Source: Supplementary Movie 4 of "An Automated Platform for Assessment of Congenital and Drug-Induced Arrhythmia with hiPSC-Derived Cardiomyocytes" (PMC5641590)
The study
The authors record membrane voltage optically in cardiomyocytes made from human induced pluripotent stem cells, grown as monolayers in 384-well plates, to test how drugs and a patient mutation affect their electrical activity.

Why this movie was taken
It is the no-drug control for a set of wells given dofetilide, a blocker of the hERG potassium channel. The cells are iCell cardiomyocytes from a healthy donor. Single panel. Green is VF2.1.Cl, a voltage-sensitive dye in the plasma membrane (dyes of this type brighten on depolarisation). Blue is presumably Hoechst (nuclei); the methods describe one Hoechst image taken after the time series, so blue probably cannot show movement. IC200 KIC microscope, 20x, 33 Hz for 20 s, played in real time; about half the file's frames are repeats. No scale bar or clock.

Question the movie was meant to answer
How does the voltage-dye signal behave over time and across the field in untreated cells, and is there any visible movement?

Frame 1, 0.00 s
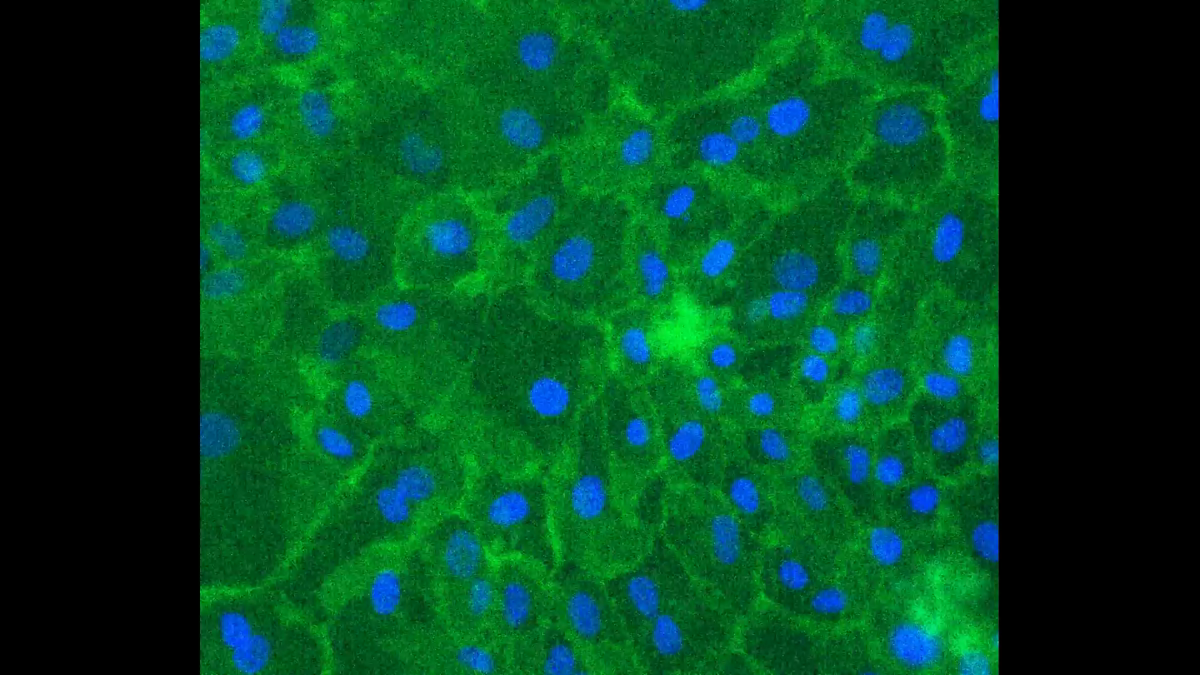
These cardiomyocytes form a confluent, electrically active sheet. Nuclei lie throughout the field, more tightly packed in the boxed region, and VF2.1.Cl traces borders where the plasma membranes of neighbours meet. Some nuclei sit in touching pairs, which could mean binucleate cells or simply close neighbours.

In iCell monolayers generally, spontaneous pacemaking starts each beat: sodium channels drive the upstroke, L-type calcium current holds the plateau and triggers contraction, and potassium currents, including hERG's IKr, repolarise the membrane. Gap junctions pass current between cells, so a coupled sheet should fire almost together. VF2.1.Cl sits in the membrane, where depolarisation relieves quenching of its fluorescence, so each action potential should appear as a brief brightening. This untreated well supplies the normal rhythm and duration against which dofetilide's block of hERG, expected to delay repolarisation, can be judged.

For now the sheet's electrical phase is unknown, because one frame has no baseline. The brightness differences mostly report how much stained membrane lies in the light path, not voltage. The two intensely stained patches are probably rounded or dying cells, or piled-up membrane, that took up extra dye. Any contraction will have to be read from the membrane outlines, since the nuclear image is probably a single still.

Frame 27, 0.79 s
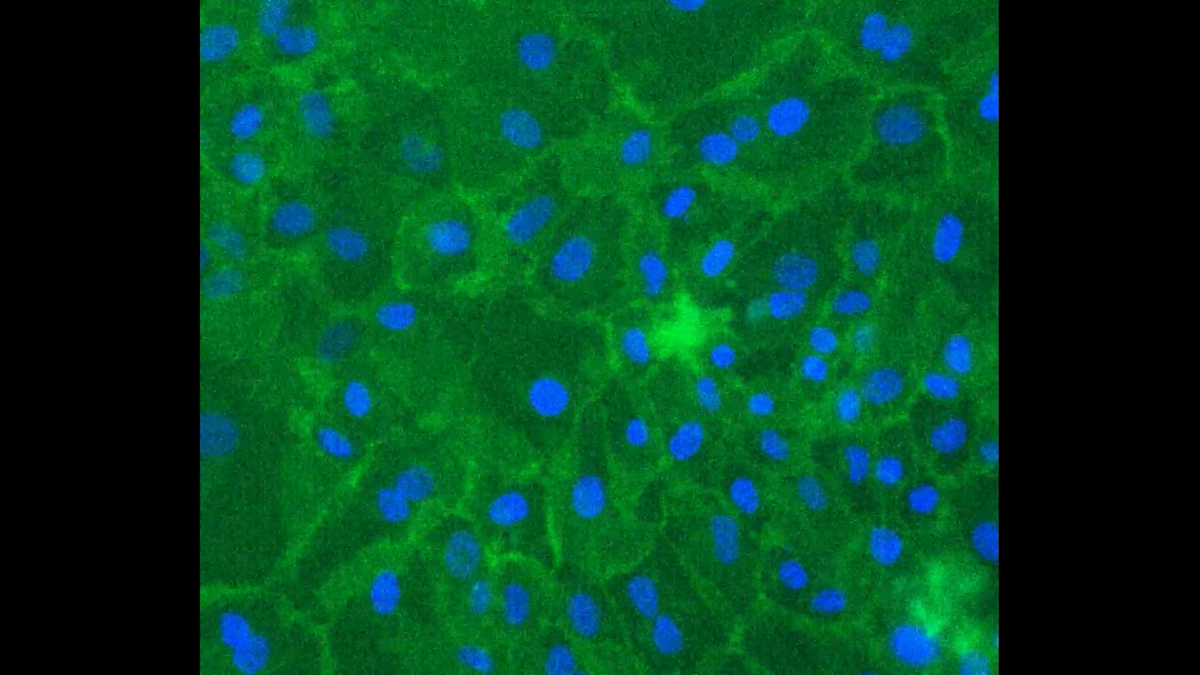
The sheet fires, contracts and repolarises. The movie seems to open on an upstroke: VF2.1.Cl is at an intermediate level at 0.00 s and bright across the field by 0.06 s, while the membrane outlines are only then leaving their first positions. A dim start-up frame could mimic the intermediate level, so the upstroke's exact time is uncertain. The dye then declines slowly, falls to half at about 0.5 s and is low by about 0.65 s, with no visible travelling front, as expected if gap junctions keep neighbours nearly in step.

In human cardiomyocytes generally, L-type calcium current wanes late in the plateau while IKr through hERG grows and returns the membrane to rest. This downstroke is the phase dofetilide should delay.

The cells also shorten. Membrane outlines are most displaced at about 0.2 to 0.3 s, during the plateau, are about halfway back near 0.5 s and are close to rest by 0.67 s. Neighbouring areas move in different directions, so this is not stage drift.

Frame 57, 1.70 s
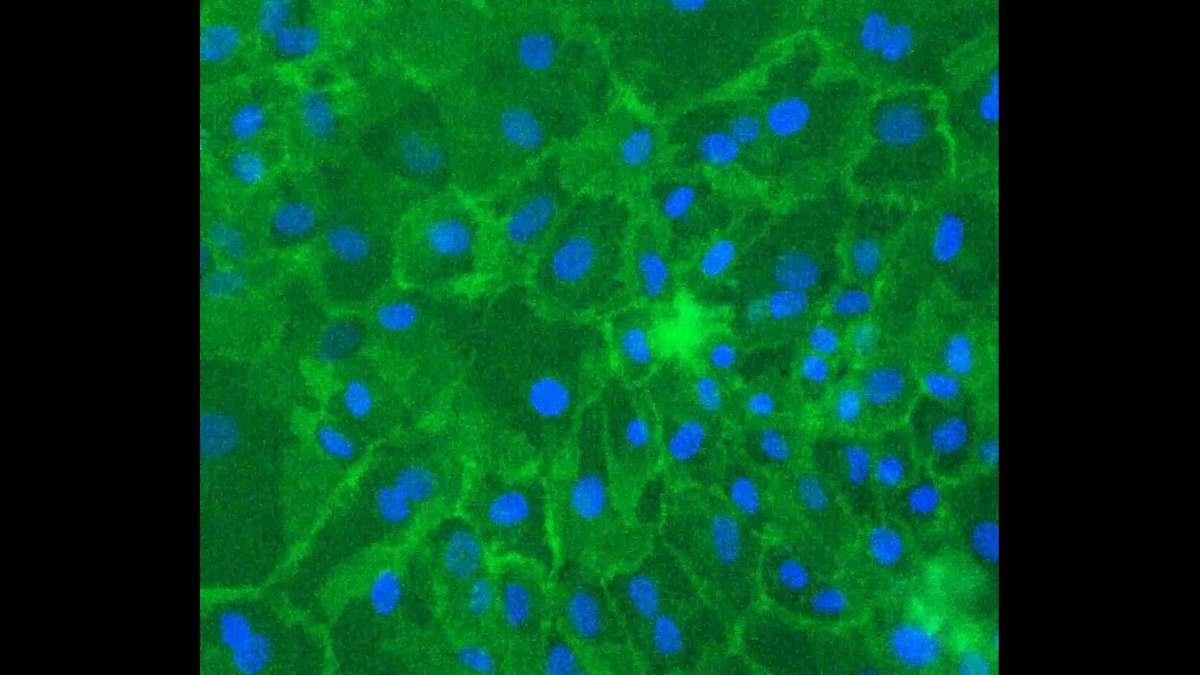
The sheet rests, drifts slowly toward threshold and fires its next action potential. VF2.1.Cl stays low from 0.79 s, but averaged over the field it creeps upward to 1.58 s by about 7% of a full action potential, then jumps to its peak by 1.64 s. Bleaching would lower the signal, so the creep probably reports slow diastolic depolarisation, the pacemaker phase of spontaneously beating cells. It may arise in these cells or spread from a pacemaker elsewhere.

The jump takes no more than about 0.06 s, far faster than the fall. In cardiomyocytes generally, sodium current drives the upstroke within milliseconds. Neighbours brighten together with no resolvable front, consistent with gap-junction coupling, though a fast wave could cross this small field between frames. The previous upstroke was at or near 0.00 s, so the beats are about 1.6 s apart, near 37 per minute.

Contraction follows voltage. At 1.64 s the dye is already maximal while the outlines are almost at rest, and by 1.70 s they have moved about 40% of the way to their peak. This delay separates real shortening from a brightness effect.

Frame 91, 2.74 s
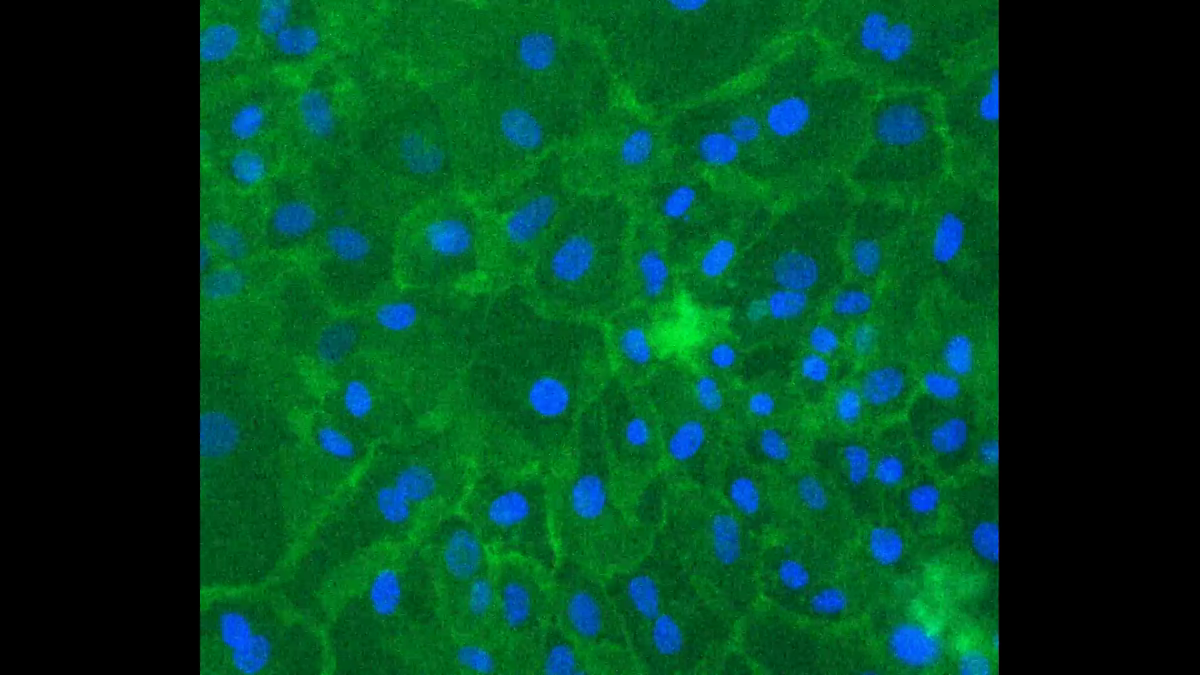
The sheet completes this action potential, contracting during its plateau and relaxing as it repolarises. VF2.1.Cl declines steadily from its peak at 1.64 to 1.70 s, keeps about 60% of the rise at 2.0 s, then falls steeply through half at about 2.11 s and is low by 2.22 s. Depolarisation therefore lasts about 0.5 s to half and 0.6 s to near-complete repolarisation. That is the control duration dofetilide should lengthen; in iCell cardiomyocytes, dofetilide and its hERG-blocking relatives prolong the action potential (PMC5573420).

The sloping plateau and faster final fall fit inward calcium current giving way to outward potassium current, probably with a large IKr share, though the dye cannot separate the currents. The two repolarisations are about 1.6 s apart, and neighbours dim together.

Membrane outlines across the field are most displaced at about 1.9 s, halfway back by about 2.13 s and close to rest by about 2.3 s. Shortening thus peaks roughly 0.25 s after the upstroke, as expected when calcium entering through L-type channels triggers release that activates the myofilaments.

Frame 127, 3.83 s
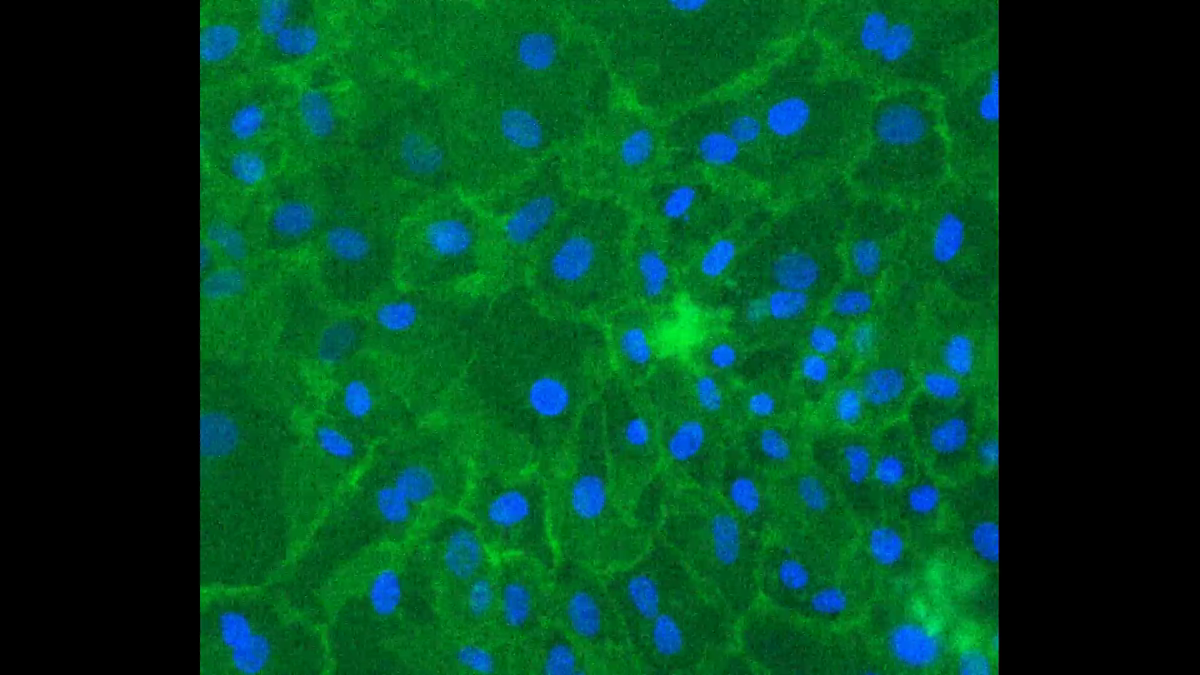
The sheet rests, fires another action potential and contracts with it. VF2.1.Cl rises slightly through diastole, jumps between 3.22 and 3.28 s, declines through the plateau, passes half at about 3.77 s and is nearly at rest by 3.87 s. Depolarisation lasts about 0.5 s to half and 0.6 s to near-complete repolarisation, matching the previous beat. The last two upstrokes lie about 1.64 s apart, near 37 beats per minute, which supports a steady rhythm, probably set by one dominant pacemaker site that need not be in view. Neighbours again brighten and dim together.

The beat's contraction repeats the earlier timing. Outlines across the field begin to shift within about 0.1 s of the upstroke, are most displaced near 3.5 s, while the membranes are still depolarised, and are about 70% of the way back at 3.83 s. The slight reshaping seen at 3.83 s compared with 2.74 s is therefore the tail of relaxation, not the peak of shortening. In the most mobile areas borders travel about a tenth to a fifth of a nucleus's width; elsewhere much less.

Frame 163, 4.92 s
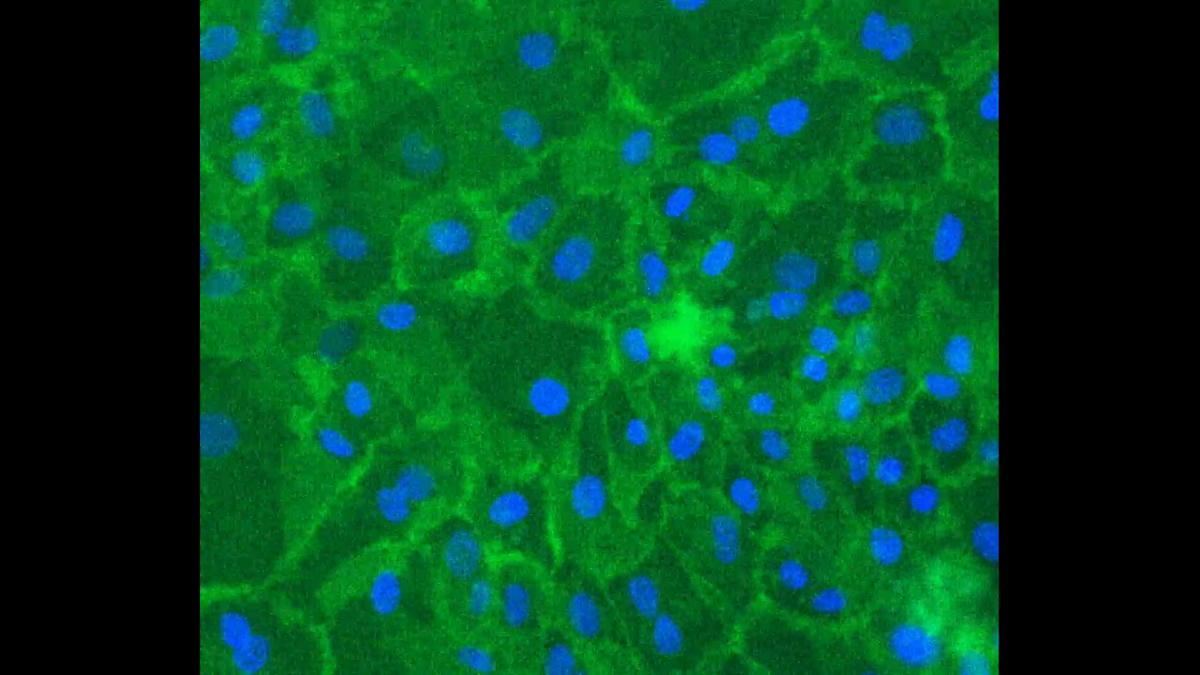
The sheet finishes relaxing, rests and fires again. The last 30% of the contraction at 3.83 s is mostly gone by about 3.95 s, and the outlines then stay near rest. VF2.1.Cl is lowest around 4.2 s and creeps up by about 8% of an action potential before the upstroke. Because the outlines hardly move in late diastole, this rise probably reports slow diastolic depolarisation, not motion. In human stem-cell-derived pacemaker cardiomyocytes the funny current has been characterised (PMC8245366); the dye cannot show which current acts here.

At 4.92 s the whole field is caught at about 70% of its peak brightness, with no consistent gradient from one side to the other. Crowded and flat regions therefore depolarise nearly at once, as gap-junction coupling predicts, with any delay across the field probably only a small part of one frame. This upstroke follows the last by about 1.65 s, so the mean period over two cycles is about 1.64 s, or 37 beats per minute.

The outlines have not yet moved at 4.92 s. Voltage again leads shortening.

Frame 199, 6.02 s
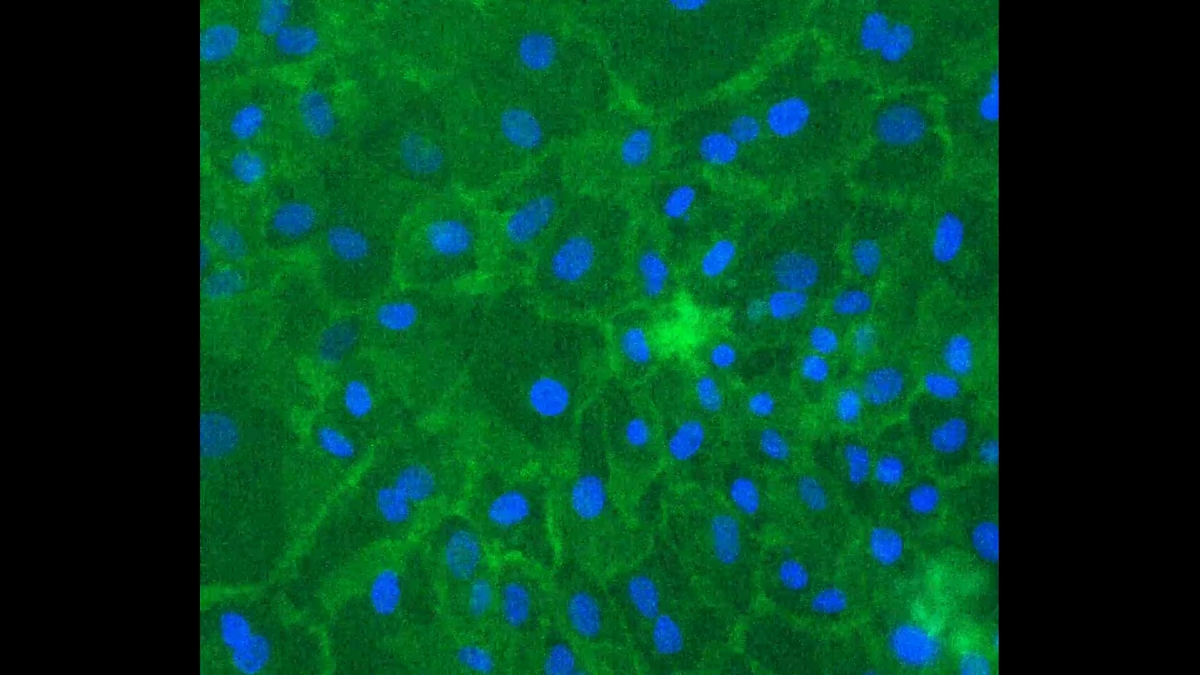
The sheet completes this action potential, contracting and relaxing within it. VF2.1.Cl peaks near 5.0 s, declines along a sloping plateau, passes half at about 5.42 s and is near rest by about 5.5 s. The durations, about 0.5 s to half and 0.6 s to near-complete repolarisation, agree with the earlier beats within the sampling.

Successive downstrokes are about 1.65 s apart, matching the upstrokes. Such repeatable repolarisation suggests that the balance between waning calcium current and growing potassium current, probably including IKr, resets fully during each diastole. No secondary brightening interrupts the fall, so there is no sign of an early or delayed afterdepolarisation, the kind of event hERG block can provoke. The crowded region and its neighbours dim together, consistent with gap-junction coupling.

Membrane outlines are most displaced near 5.2 s, on the plateau, are halfway back by about 5.4 s and are close to rest by about 5.5 to 5.6 s. By 6.02 s the tissue is relaxed and its outlines lie where they began, so the shortening is fully reversible from beat to beat.

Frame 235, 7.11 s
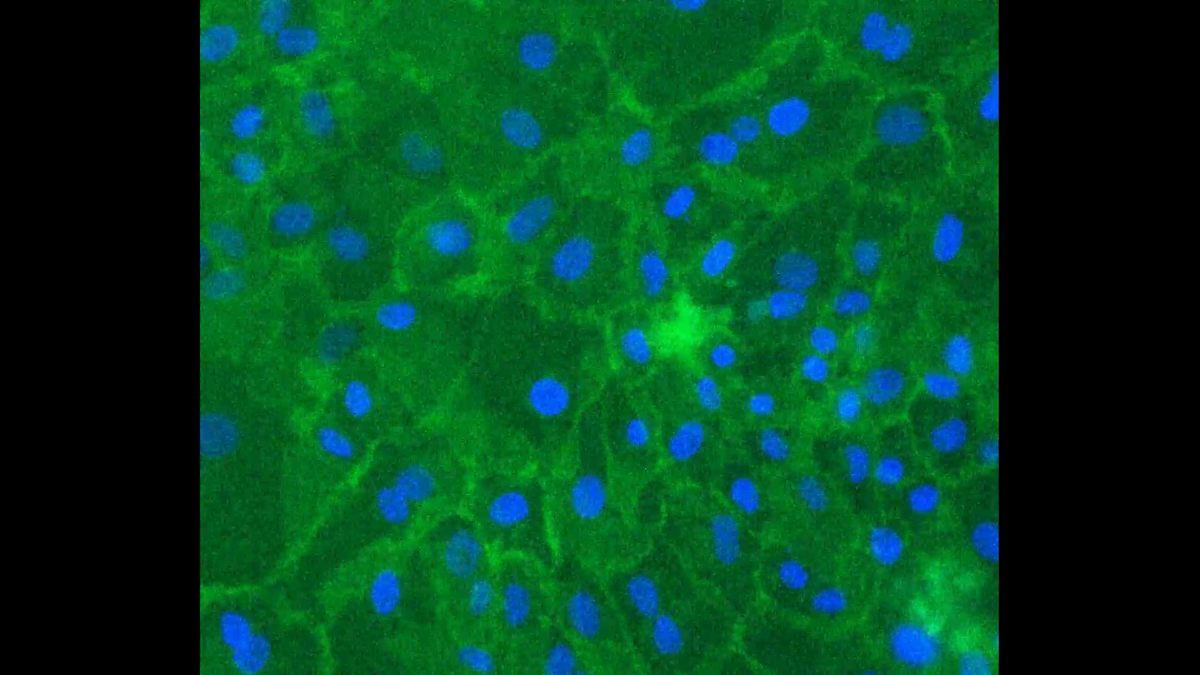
The sheet rests, fires, contracts and is nearly repolarised by 7.11 s. VF2.1.Cl creeps up slightly through diastole, jumps between 6.50 and 6.57 s, declines along the plateau, passes half at about 7.06 s and approaches baseline by about 7.15 s. Depolarisation again lasts about 0.5 s to half and 0.6 s to near-complete repolarisation. Over three full cycles since 1.61 s the mean period is about 1.64 s, near 37 beats per minute, as expected of one dominant pacemaker driving a coupled sheet.

The outlines leave rest after the upstroke, are most displaced near 6.8 s and are about two-thirds of the way back at 7.11 s. The reshaping of borders visible then, compared with 6.02 s, is the last part of relaxation, as at 3.83 s. Peak shortening falls during the plateau and relaxation runs nearly in step with repolarisation. In cardiomyocytes generally, calcium entry falls as the plateau ends while the sarcoplasmic reticulum and sodium–calcium exchange clear calcium, so force and voltage decline together. The nuclei, probably a still, do not follow.

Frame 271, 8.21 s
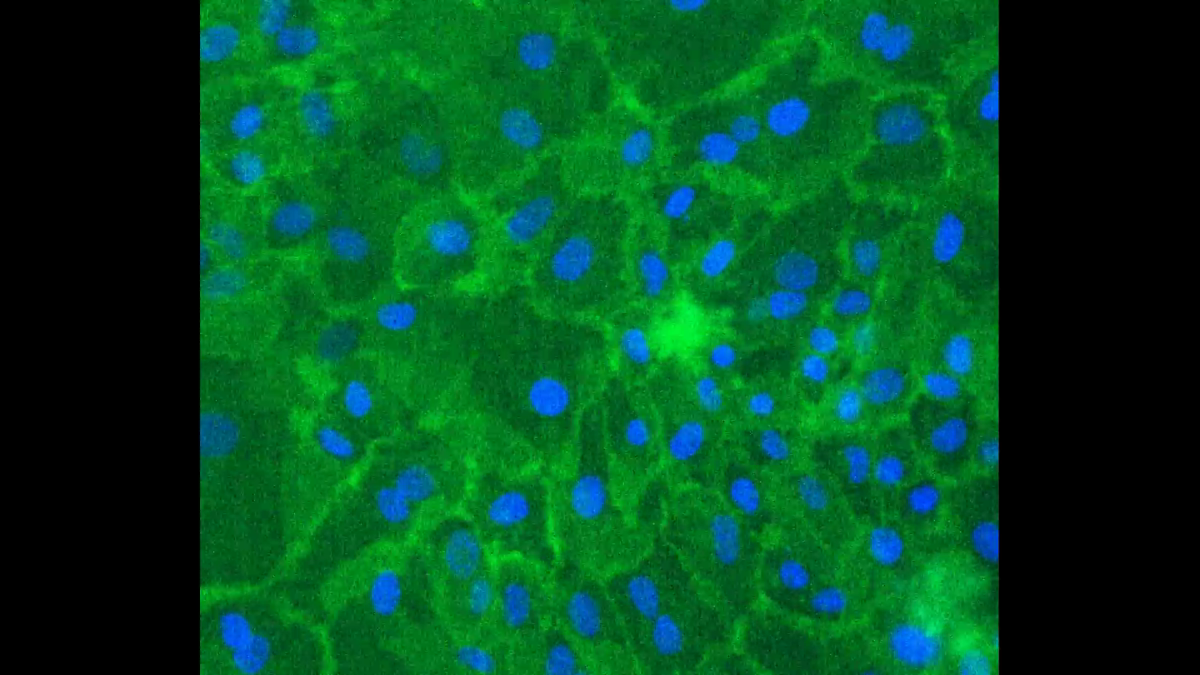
The sheet finishes relaxing, rests through diastole and fires another action potential. About a third of the contraction remains at 7.11 s and nearly all has gone by about 7.25 s. VF2.1.Cl is lowest around 7.4 s and creeps upward until 8.15 s, by about 7% of an action potential, before brightening across the field by 8.21 s. The mean period stays about 1.64 s, near 37 beats per minute.

In cardiomyocytes generally, this rest lets sodium and calcium channels recover from inactivation, while slow pacemaker currents bring some cells back to threshold. The gentle, smooth rise fits that diastolic depolarisation. No extra beat or delayed afterdepolarisation appears on it at this sampling.

The broad, dim area around the large round nucleus near the centre brightens less in absolute terms than its neighbours, but it does brighten in step with them. Relative to its own resting brightness the change is only somewhat smaller. Thin or lightly stained membrane is the simplest explanation, although light from neighbouring cells could contribute.

The outlines are still at rest at 8.21 s, because shortening lags the upstroke.

